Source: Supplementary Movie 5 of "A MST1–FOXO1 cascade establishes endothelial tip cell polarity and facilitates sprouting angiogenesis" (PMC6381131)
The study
The authors ask how endothelial cells at the front of growing vessels orient and move, testing the kinase MST1 and the transcription factor FOXO1 in mice and in cultured human umbilical vein endothelial cells (HUVECs).

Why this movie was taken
It belongs to a cell-tracking set from a wound scratch assay comparing control, MST1 and FOXO1 siRNA. This one is labelled siMST1: HUVECs treated with siRNA to reduce MST1. A confluent layer was scratched with a pipette tip; the cell sheet is on the left, the cell-free gap on the right. Phase contrast, no fluorescent marker. Coloured squares mark individual cells followed with CellTracker software; dotted lines of matching colour appear to be their paths, already drawn in the first frame. The methods give one image every 10 min for 15 h, but the file has 74 frames and no clock, so its exact time span is unsure. No scale bar.

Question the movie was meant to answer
How do individual MST1-depleted cells move after a scratch, in direction, path, speed and shape?

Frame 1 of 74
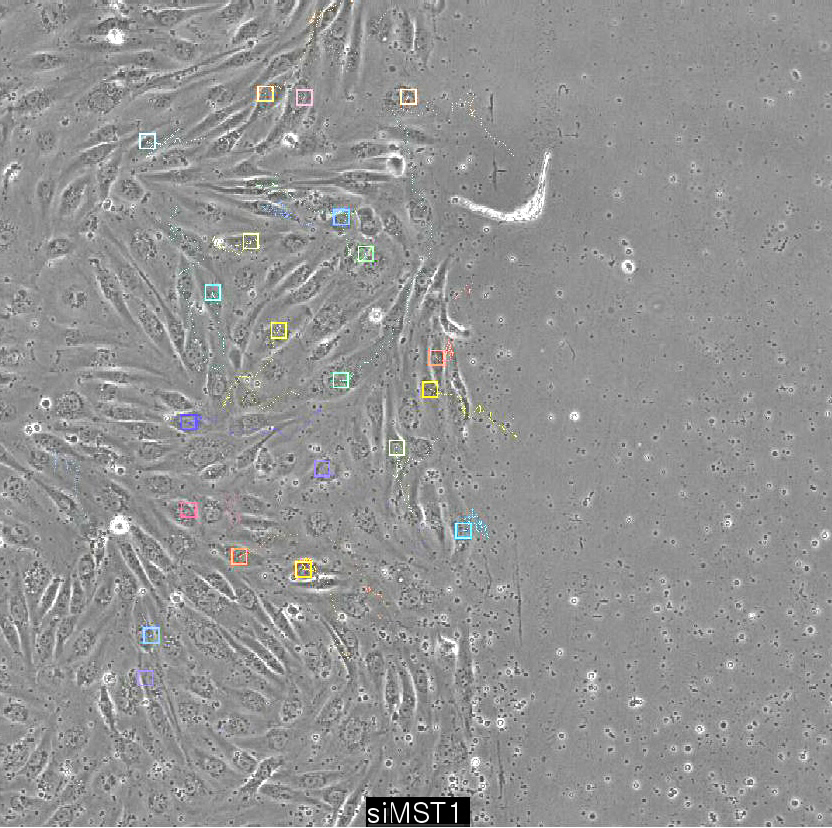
This human endothelial sheet has just lost its neighbours along one side, and its front cells have not yet visibly turned to invade the space. HUVECs line vessels as a single layer joined by VE-cadherin junctions. In wounded endothelium, loss of contact on one side normally triggers Rac-driven lamellipodia at the free edge. The centrosome and Golgi typically reorient toward the gap, and junctions pass the pull to the rows behind. MST1, a Hippo-family kinase, can phosphorylate FOXO proteins and send them into the nucleus under oxidative stress. Reducing it tests whether this signalling helps cells choose and hold a direction, though the knockdown itself cannot be seen here.

The layer behind the wound is nearly continuous, with spindle-shaped cells aligned in local streams that point different ways, as confluent HUVECs often do. Many edge cells lie along the scratch rather than across it, and broad lamellipodia are not obvious. This probably reflects the layer's earlier alignment and the scrape, so it cannot yet be blamed on MST1 loss. The gap holds debris and a curled strip, probably scraped-off material. The pre-drawn paths include bent, clustered and edge-parallel routes as well as gapward ones, hinting at uneven guidance, but no movement has been seen yet.

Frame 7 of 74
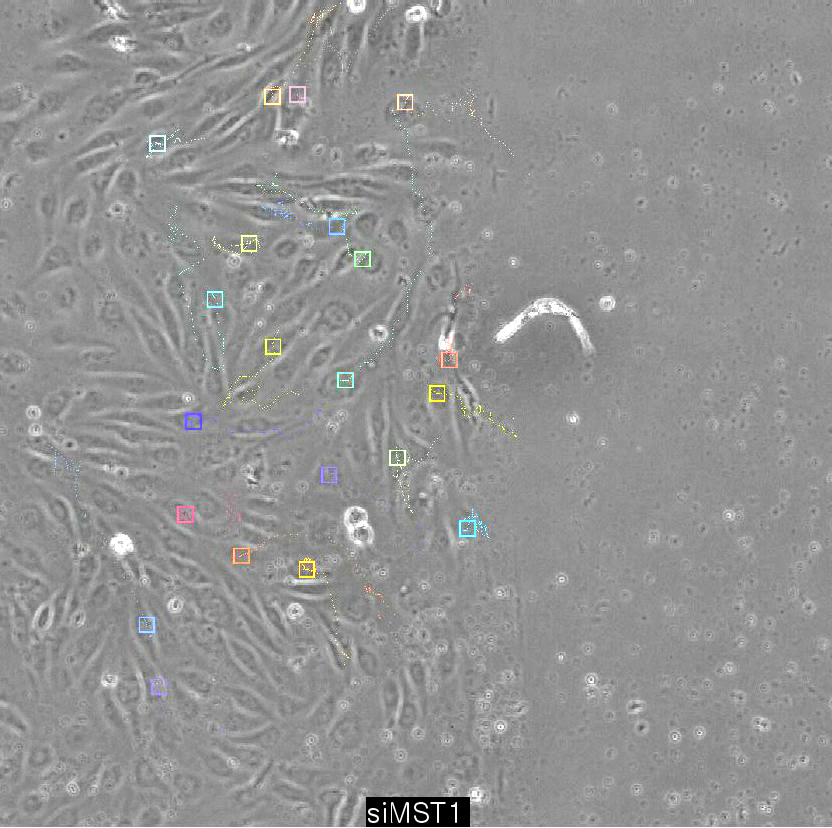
The MST1-depleted sheet is moving, but its cells have not yet joined in one advance toward the gap. Two tracked front cells in the middle of the edge shift slightly into the open space, so free-edge cells can start to migrate. Another front cell, nearer the upper end, drifts along the edge and slightly back. Behind them, followed cells move less than about a cell length in different directions, some along their own long axes and one away from the wound. These local streams probably still steer cells more than the free edge does. This early mix could be normal lag before polarity and junctional pulling spread backward, so it is not yet an MST1 effect.

Within the layer, a cell rounds up and then appears as two touching round bodies, most likely a mitosis, though settled loose cells are possible. Softer focus now hides thin lamellipodia, so their absence cannot be judged.

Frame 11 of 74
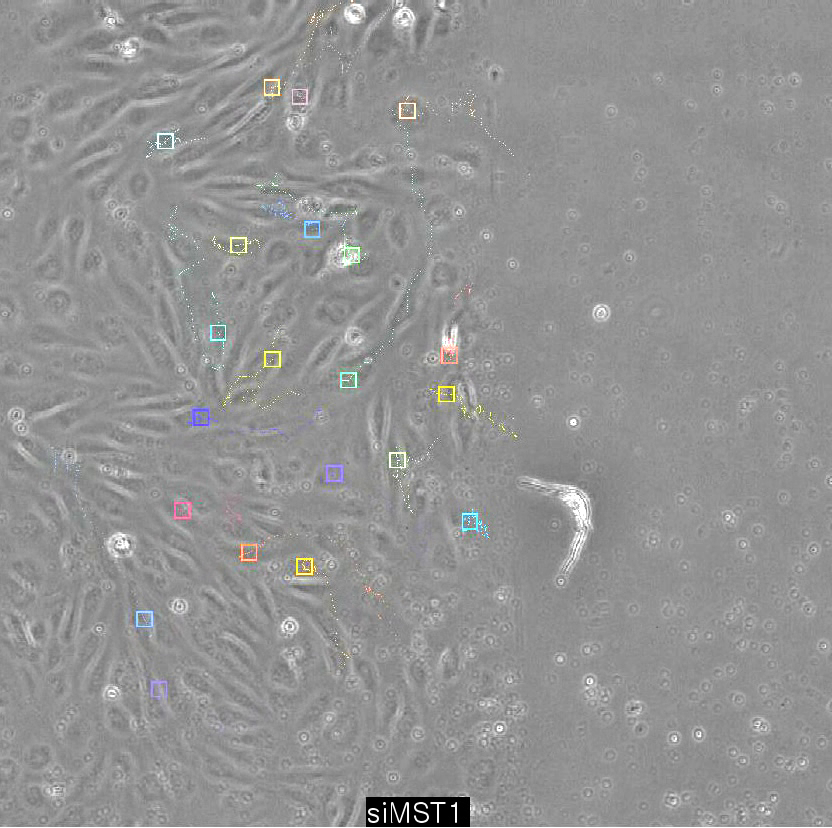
The MST1-depleted cells keep moving without a shared heading, and the sheet's front barely advances. One front cell near the middle of the edge steps a little farther into the gap, but the tracked cells above and below it stay nearly in place or slide along the edge. The fastest followed cells lie deeper: one travels along the elongated cells around it, parallel to the wound, and another retreats from the gap. Motility is therefore intact, while the wound's directional cue is weak or has not yet spread through junctions. Loss of MST1 could contribute, but early lag and existing cell alignment remain alternatives without the control.

The two touching round bodies lose their bright edges within one frame and flatten into the layer at the same spot, with nothing drifting away. Rounding in place, splitting into two equal halves and re-spreading make this a division, so the depleted layer still proliferates after wounding. A tracked cell in the layer abruptly becomes bright and lumpy in the last frame, perhaps rounding for division, blebbing, or lying beneath a settled cell.

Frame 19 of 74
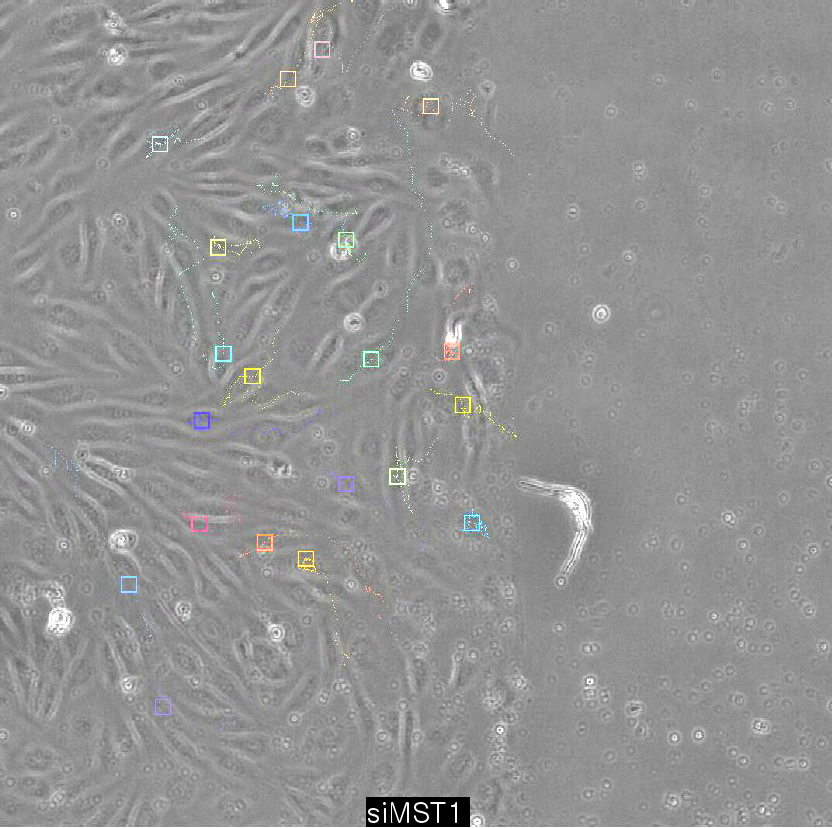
The MST1-depleted cells are migrating steadily, and more of them now head toward the gap, but neighbours still disagree, so the sheet's front advances little. The tracked front cell near the upper end, which had drifted back, now moves gapward, as does one in the middle of the edge. Two other front cells barely move, and another tracked cell near the edge slides parallel to it. Several cells behind also turn partly gapward, so the wound cue may be reaching deeper rows. Meanwhile others travel steadily away, one deep cell among aligned, elongated neighbours.

One elongated cell points toward the gap yet hardly moves, so axis alignment alone does not produce advance; front-rear polarity or traction against its neighbours may be limiting. Weak directional coordination fits MST1 loss, but opposing local streams could do the same without it.

The bright, lumpy tracked cell dims without visible daughters, making division less likely than blebbing or an overlying loose cell.

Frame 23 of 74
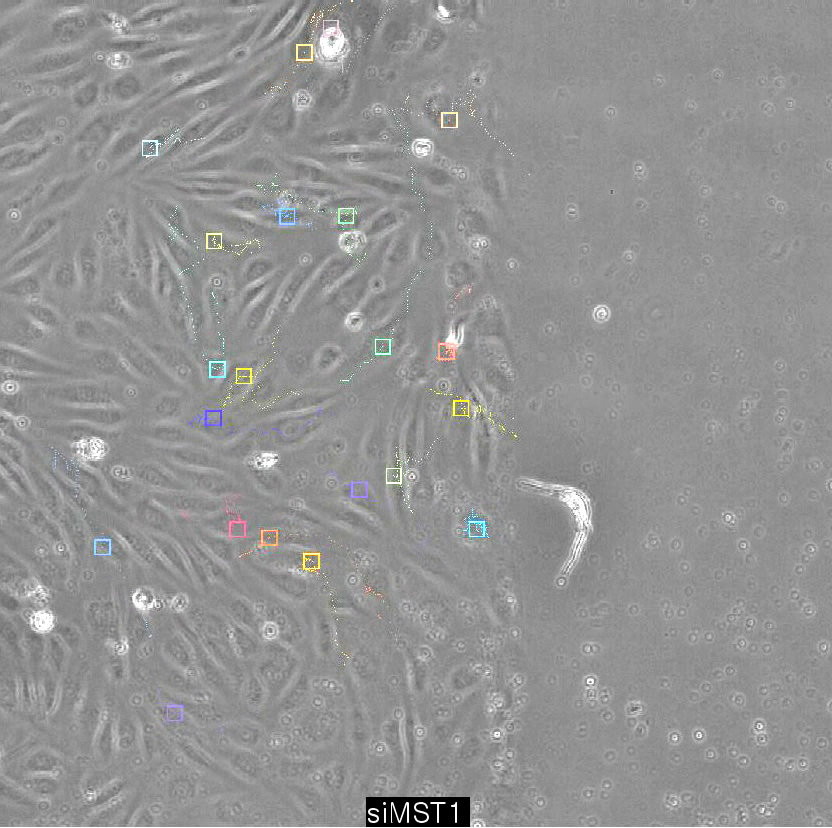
The MST1-depleted cells stay motile but split between advance and retreat, and the sheet's front barely moves. About half of the followed cells behind the edge move gapward. One makes the largest such advance along its elongated neighbours, building on the turn it made after drifting back early on. Yet about a third of the followers retreat, and a deep cell still runs quickly away from the wound, so the cue remains patchy rather than spreading steadily. At the front, only the upper tracked cell clearly steps outward, while the others hold place or shift slightly. Motility is therefore probably not what limits closure; front cells may be failing to turn traction into persistent forward pulling, although slow leader formation would look similar. Whether this exceeds control behaviour cannot be judged here.

The tracked cell that looked bright and lumpy moves off while the round body stays behind, correcting my blebbing idea: a loose overlying cell is more likely. Other bright, lumpy bodies stand out within the layer. One was already lying there dimly and has only brightened, so it need not be a new event; no division is visible.

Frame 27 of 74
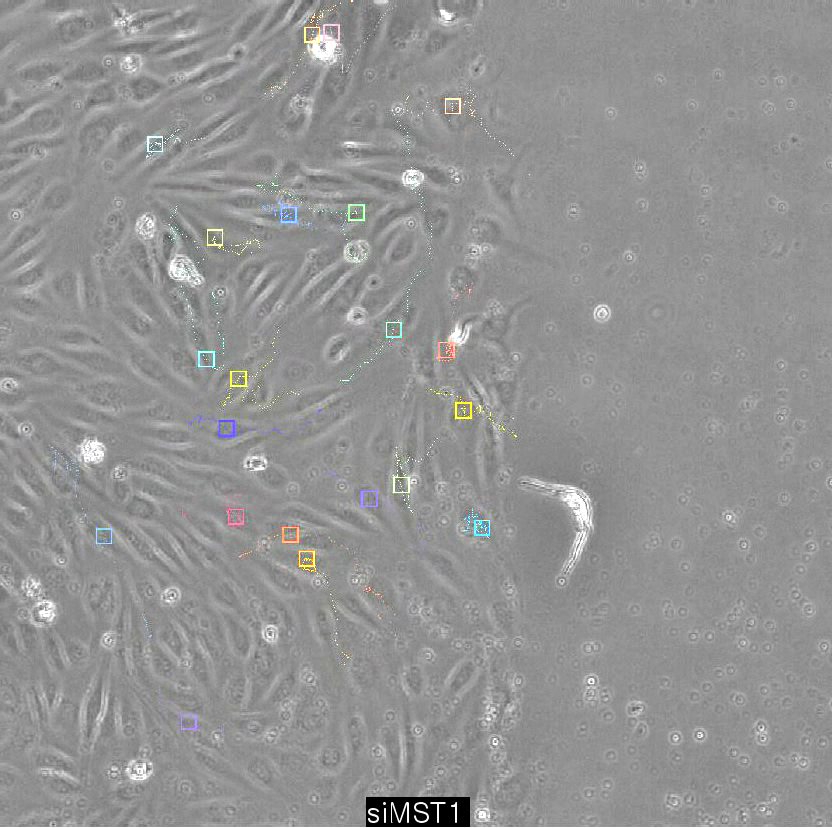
The MST1-depleted cells keep streaming gapward behind the edge without a matching advance of the front, so follower movement and leader progress remain uncoupled. One cell in the rows behind travels almost straight toward the wound, and several others move diagonally along their elongated neighbours. Yet the middle front cells nearly hold place, and the upper one now slides mainly along the edge, so its earlier outward step was not persistent. A few untracked edge cells seem to extend thin, pointed processes into the gap, suggesting protrusion may be possible while stable adhesion or polarity is lacking. Followers may therefore be closing up behind slow leaders; MST1 loss could contribute, but this needs the control.

Deep in the layer, a bright, elongated body appears over spindle-shaped cells, then becomes two separate bodies. Division is possible, but no single rounded stage precedes it, so a loose clump coming apart or cells retracting are alternatives. Elsewhere, a bright body crosses several cell lengths, far faster than the attached cells, confirming that some are loose.

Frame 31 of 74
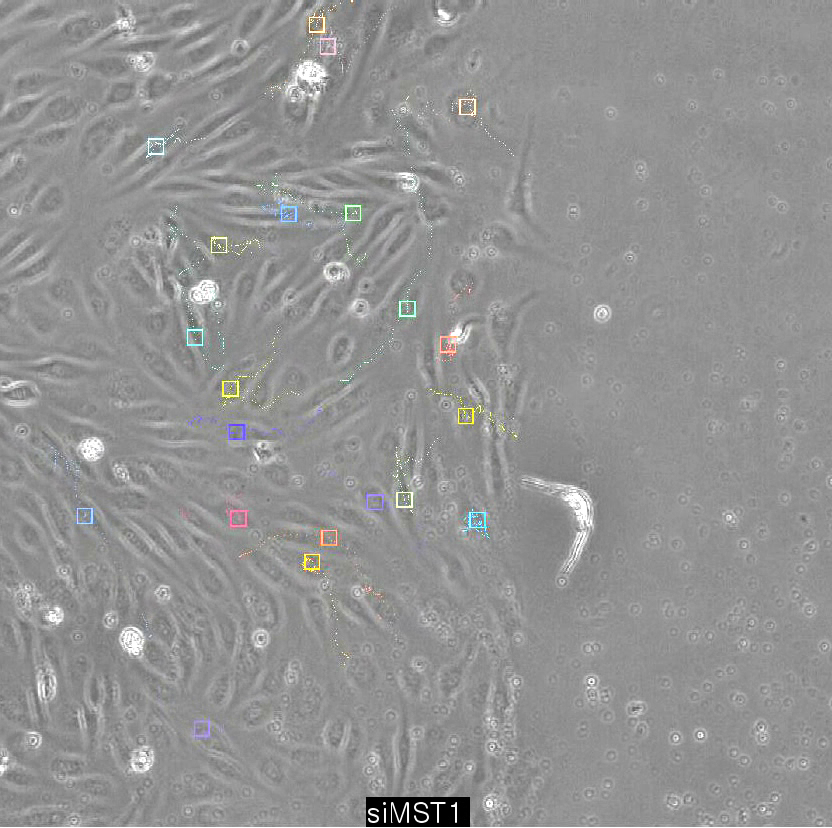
The MST1-depleted cells still follow their local streams, but a few leaders may be emerging at the upper front. One untracked edge cell there stands farther into the gap and draws out a long, thin process. The process runs mostly along the wound edge, so the cell protrudes without pointing cleanly forward. The tracked cell near it steps outward again after its slide along the edge. The middle and lower tracked front cells stay almost in place, one slipping slightly back.

Behind the edge, the cell already heading straight gapward is now the fastest followed cell, while close neighbours barely move. Two deeper cells retreat, so speed probably depends on each cell's polarity and neighbours more than on distance from the wound. MST1 loss could cause this spread, but the control is needed.

Deep in the layer, an attached spindle cell divides: it draws into a smooth, bright-edged oval, a bright septum splits it into two equal halves, and both flatten in place within about two frames. The two bright bodies from the earlier split behave differently. One fades among the spindle-shaped cells, while the other compacts, shifts and becomes lobed, so they are more likely loose or dying cells than daughters.

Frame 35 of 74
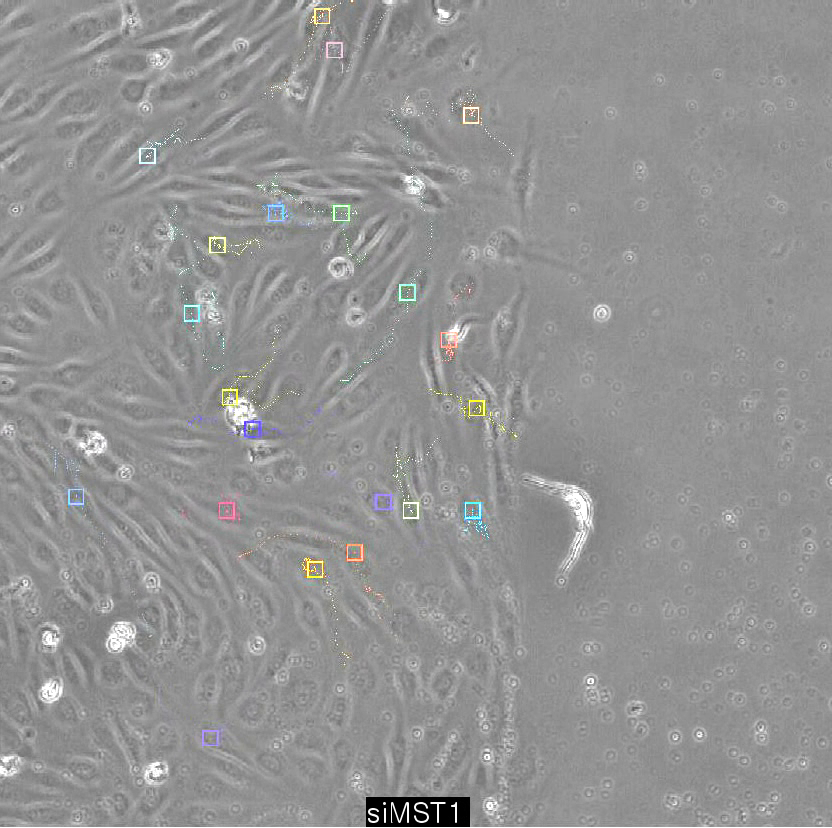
The MST1-depleted cells still move in small, opposing groups, so their motility adds up to little advance of the sheet. The follower that has been heading straight gapward remains the fastest tracked cell in that direction, and another deep cell now speeds up the same way. Farther up, two neighbours in one aligned band retreat together by similar distances, suggesting that junctions or a shared alignment carry them as a unit. Other followed cells travel parallel to the wound.

At the front, one middle cell steps outward, its neighbours barely move or slip along the edge, and the upper tracked cell slides along it. The possible leader I noted there stays thin and edge-parallel, yet its body migrates along the wound, so it has traction but not a gapward heading. The edge cell beside it does the reverse: it holds a process out into the gap while its body stays nearly in place. Front-rear polarity that is not tied to the free edge would fit, but the control is needed.

A bright clump crosses many cell lengths while the cells beneath keep their arrangement: it is loose material drifting over the layer, not migration.

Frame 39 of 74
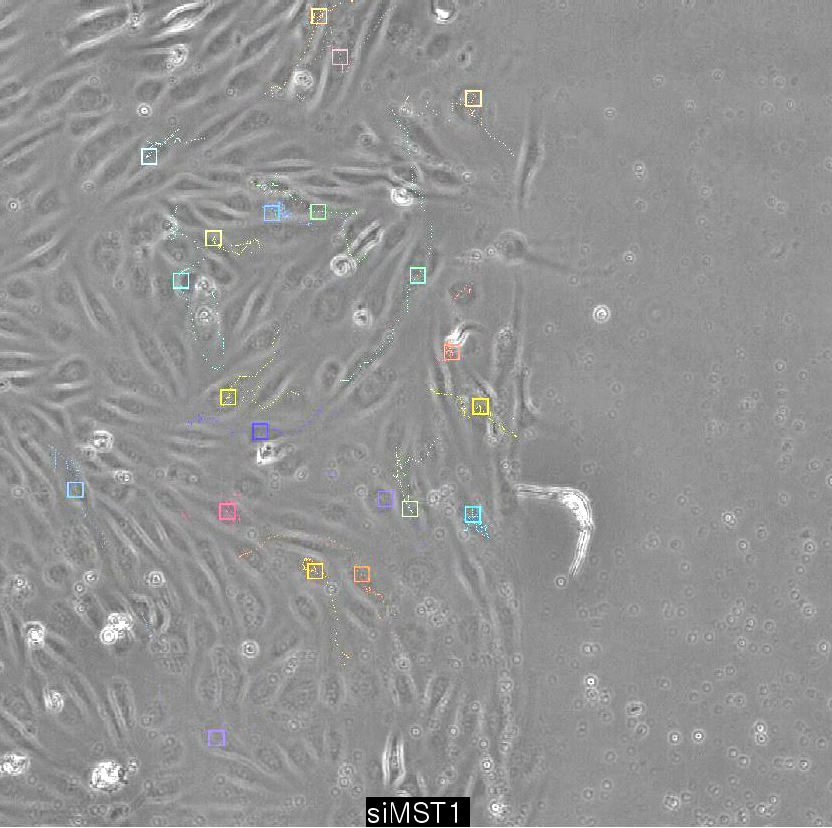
The MST1-depleted cells keep their motility but lose heading, even the best-directed one. The follower that had run straight gapward now turns and travels mainly parallel to the wound, so its persistence was temporary; it may have met slow cells ahead or lost stable front-rear polarity. Another deep cell speeds up along the wound axis and slightly away from the gap.

In the aligned band above, one cell keeps retreating while its tracked neighbour barely moves, which weakens my idea that junctions carry the two as a unit. Tracked front cells slide along the edge or nearly hold place. The untracked cell at the upper front keeps its long, thin process pointed into the gap, so this protrusion is stable rather than new, while its body creeps only slightly forward. Beside it, the edge-parallel spindle continues along the wound. One cell thus holds a heading with little movement and the other moves without that heading, so protrusion and traction may be poorly matched within single cells. The control is still needed to blame MST1 loss.

The loose clump drifts on, leaving the cells beneath in place.

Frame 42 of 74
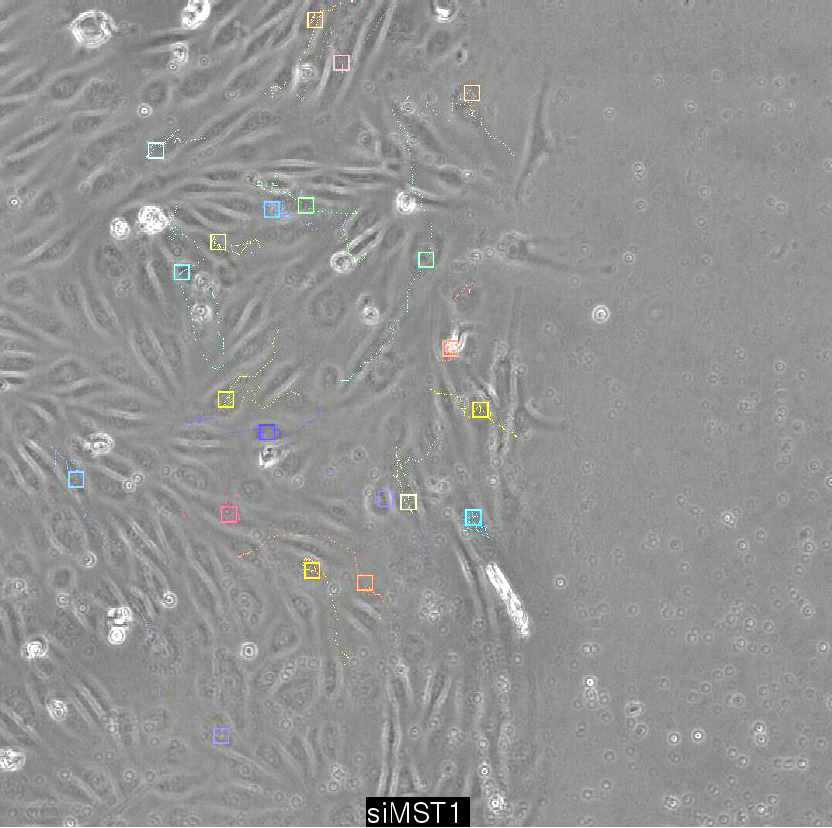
The MST1-depleted cells still move without a common heading, but one leader-like cell at the upper front now makes real progress. This untracked spindle cell, which had been sliding along the wound, shifts its body slightly into the gap and bulges gapward, so its traction now carries it partly forward. Its neighbour keeps a long process in the gap, yet its body barely moves, so holding a protrusion is not enough to pull a cell forward quickly.

The tracked front cells barely move. The fastest tracked cell, just behind them, travels mostly parallel to the wound, and the formerly straight-moving follower keeps turning along that axis. In the aligned band, one cell retreats quickly while its neighbour hardly moves, again arguing against a junction-linked unit. The directional cue is probably not being held by each cell's polarity, though local alignment could do this too.

Two bright-edged cells far behind the edge become rounder and lumpy; retraction or death is as likely as mitotic rounding. The curled strip swings against the edge, probably passively.

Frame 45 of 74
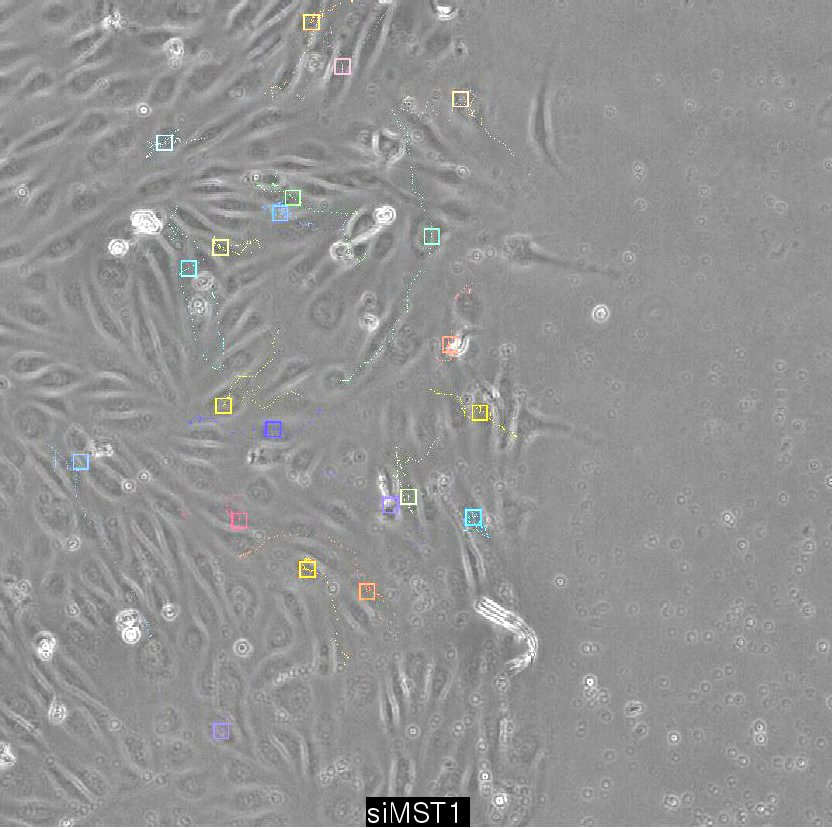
The MST1-depleted cells still push individual cells forward without the sheet following. The upper leader-like cell loses its gapward bulge and becomes a thin spindle again, but it does not give back ground: its body keeps its position in the gap and moves on along the wound. It therefore has traction, and its heading is what fails to stay gapward. Its neighbour keeps its long process with little body movement, while an untracked cell at the middle of the edge extends a longer process into the gap. Protrusion thus keeps starting at single cells without carrying the front forward.

The upper tracked front cell backs away from the gap and the others nearly hold place. Just behind, the fastest cell still runs parallel to the wound. In the aligned band, two neighbours slide in opposite directions, so contact alone does not impose a shared heading. Whether MST1 loss causes this needs the control.

One tracked follower turns bright-edged and elongated; rounding, retraction or an overlying loose cell are all possible, and no daughters are visible. Two bright round bodies become linked by a bright strand. The strand is the edge of an attached, elongated cell lying between them, so these are two overlying bodies beside a contracting cell rather than a pair in cytokinesis.

